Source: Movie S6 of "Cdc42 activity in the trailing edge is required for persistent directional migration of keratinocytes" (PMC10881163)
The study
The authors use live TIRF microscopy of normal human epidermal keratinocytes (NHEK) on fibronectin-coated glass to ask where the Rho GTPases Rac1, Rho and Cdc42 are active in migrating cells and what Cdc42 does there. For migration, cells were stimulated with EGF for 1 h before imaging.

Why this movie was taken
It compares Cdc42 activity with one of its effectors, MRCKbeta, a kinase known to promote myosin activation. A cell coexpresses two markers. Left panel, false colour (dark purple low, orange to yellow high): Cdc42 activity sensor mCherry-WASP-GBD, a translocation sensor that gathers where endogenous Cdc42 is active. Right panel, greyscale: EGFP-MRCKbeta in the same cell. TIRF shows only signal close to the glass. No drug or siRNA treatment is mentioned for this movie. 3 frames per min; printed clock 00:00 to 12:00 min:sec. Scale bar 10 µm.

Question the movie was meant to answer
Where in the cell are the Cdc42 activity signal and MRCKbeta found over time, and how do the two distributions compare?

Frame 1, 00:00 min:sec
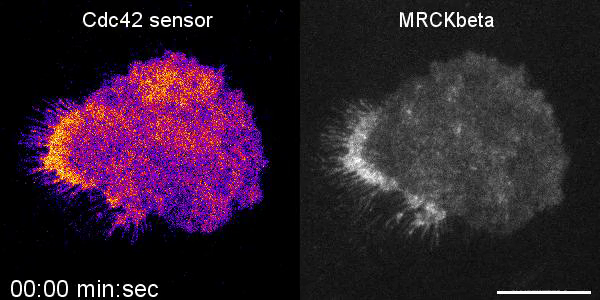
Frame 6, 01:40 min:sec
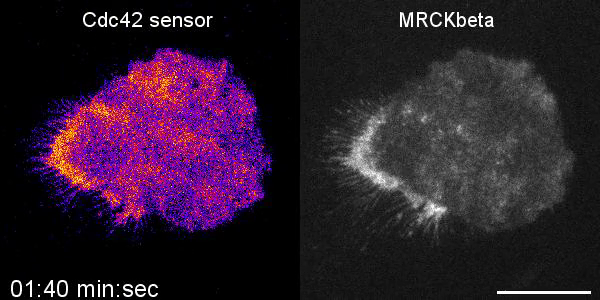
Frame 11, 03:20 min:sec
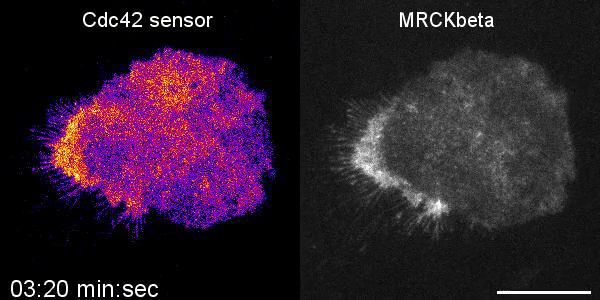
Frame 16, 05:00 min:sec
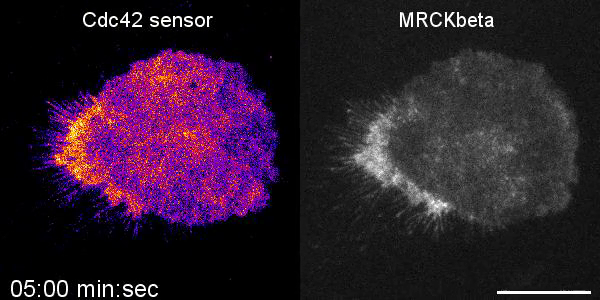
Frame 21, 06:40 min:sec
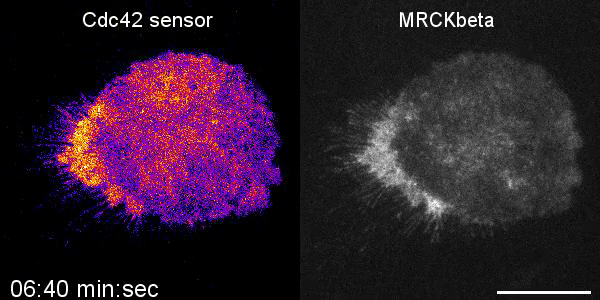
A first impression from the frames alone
A second Cdc42 domain stays fixed on the flank and carries little MRCKbeta. Frames show a broad sensor patch that brightens and dims repeatedly (for example brighter near frames 7-10, 22-23, 27-28 and 33-35) yet stays at almost the same place on the glass while the rear moves in. MRCKbeta there is limited to low haze and passing puncta. Inference: the cell may hold two Cdc42 domains with different effectors, one contractile and travelling with the rear, one stationary and possibly linked to adhesion or protrusion. The flares may be excitable pulses, but no period is established.

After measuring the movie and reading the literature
Still flank Cdc42-sensor patch; flares shared with MRCKbeta
In the one cell filmed with both markers, a second Cdc42-sensor patch stays on the cell's side with no extra MRCKbeta on average, but all six of its measurable flares also appear in the MRCKbeta channel, so neither Cdc42 pulses nor a domain with a different effector is shown.

The test that would decide this, an inert mCherry or membrane reference in the same cell, does not exist in the files, and fixed 561 nm shading cannot be checked because pixels outside the cell are clipped. The nearest substitute counts against the idea: both Cdc42-depleted cells in Movie S2 also carry persistent sensor patches, although knockdown is partial and display windows differ.

What is seen, in one cell: besides the trailing edge, a roughly 20 um2 patch on the upper flank exceeds the rest of the body in 37 of 37 frames. Its peak barely moves while the rear edge advances 3.05 um, but the adjacent flank edge is equally still, so stationarity does not single out attachment to the glass. Mean sensor excess is 84 counts against 102 at the rear, while mean MRCKbeta is at body level (0.98) and strongly raised only at the rear. The lower corner shows the reverse, strong MRCKbeta with no sensor excess. On average, then, sensor and kinase are uncoupled here.

Frame by frame the picture changes. Patch MRCKbeta exceeds the body in 16 of 37 frames, and all six sensor flares have an MRCKbeta peak within one frame. Correlation is 0.90, and 0.75 after whole-body changes are removed. Bleed-through is excluded. The channels also co-fluctuate in 12 of 13 blocks elsewhere, relative coupling is no higher in the patch, and relative sensor fluctuation there is within the range of the rest of the cell. I infer that changes in height or thickness, common to both evanescent signals, are the likelier cause (about 60%). Two results go the other way: MRCKbeta varies more in the patch than in any outside block, and coupling is below the value pure contact predicts. True flares recruiting some MRCKbeta therefore remain possible (about 30%), but would contradict the first reader's patch with little MRCKbeta. No period was found.

Non-rear patches appear by eye in three of five other movies; their low MRCKbeta cannot be tested.

The paper displays the patch in Fig. 2D, does not mention it, draws its kymograph elsewhere, and scores only the strongest site per cell. Several zones of one GTPase are known in fibroblasts; a mast-cell study used a membrane marker to guard against height artefacts.

Conclusion: patch and average lack of MRCKbeta confirmed in one cell; flares as Cdc42 pulses not shown; a second Cdc42 domain with a different effector untested and, on present counts, unlikely (17%).

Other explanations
A. Real Cdc42 flares recruiting some MRCKbeta, about 30%. For: 6 of 6 shared peaks, MRCKbeta fluctuates more in the patch than in any of 13 outside blocks, local in the map. Against: relative sensor fluctuation is within the body's range. If true, it contradicts 'carries little MRCKbeta'.
B. GFP bleed-through: excluded. 1,131 puncta detections give sensor/MRCK 0.013; the hot lower corner has +717 MRCK counts and +0.7 sensor counts; the flare slope is 0.34-0.49.
C. Whole-field focus or laser flicker: contributes (patch vs body sensor r 0.66) but r 0.75 survives its removal. About 10% as main cause of the flares.
D. Uneven 561 nm illumination for the static patch: about 20%, untestable.
E. Contact or thickness alone for the static patch: about 15%; mean MRCKbeta ratio 0.98 argues against.
F. Cytosolic, off-target or Cdc42-independent sensor pool: about 30%; patches in 2 of 2 siRNA cells.

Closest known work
Nearest: PMC10881163 (source, opened). Same cell; reports the rear Cdc42/MRCKbeta zone and displays the flank patch without comment. Left as new: the measured flank excess without average MRCKbeta excess, and the shared flares.
PMC4766498 (passages opened): fibroblasts; two Rac1 pools and a broad Cdc42 edge zone. Same: several zones of one GTPase. Differs: FRET, no MRCK.
PMC11378572 (passages opened): active-Cdc42 waves in mast cells, uncoupled from actin waves, with a membrane-marker control for TIRF height in its mDia3 wave experiment. Differs: travelling waves, formins.
PMC10234108 (passages opened): tests WASp-CRIB relocation sensors; low contrast of location sensors, N-WASP CRIB the more Cdc42-specific, fluorophore-only control.
PMC11378911 (search abstract only): excitable Rho in retractions.
None of the papers returned by 8 searches, judged mostly from titles and abstract openings, describes a stationary Cdc42 patch lacking MRCK in keratinocytes.

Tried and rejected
Bleed-through. Puncta as source of the shared rise. Whole-field brightness as sole cause. Illumination drift from background outside the cell: r 0.15-0.21 only. Flare period: none. Duplicate frames: none. Bleaching: MRCKbeta mean falls about 5%, sensor does not. Exact equality of coupling inside and outside the patch (0.50 vs 0.51 by overlapping discs, from a check values) was replaced by independent blocks: 0.52 vs 0.63 at offset 600. No enrichment of MRCKbeta at any time: wrong, 16 of 37 frames exceed the body.

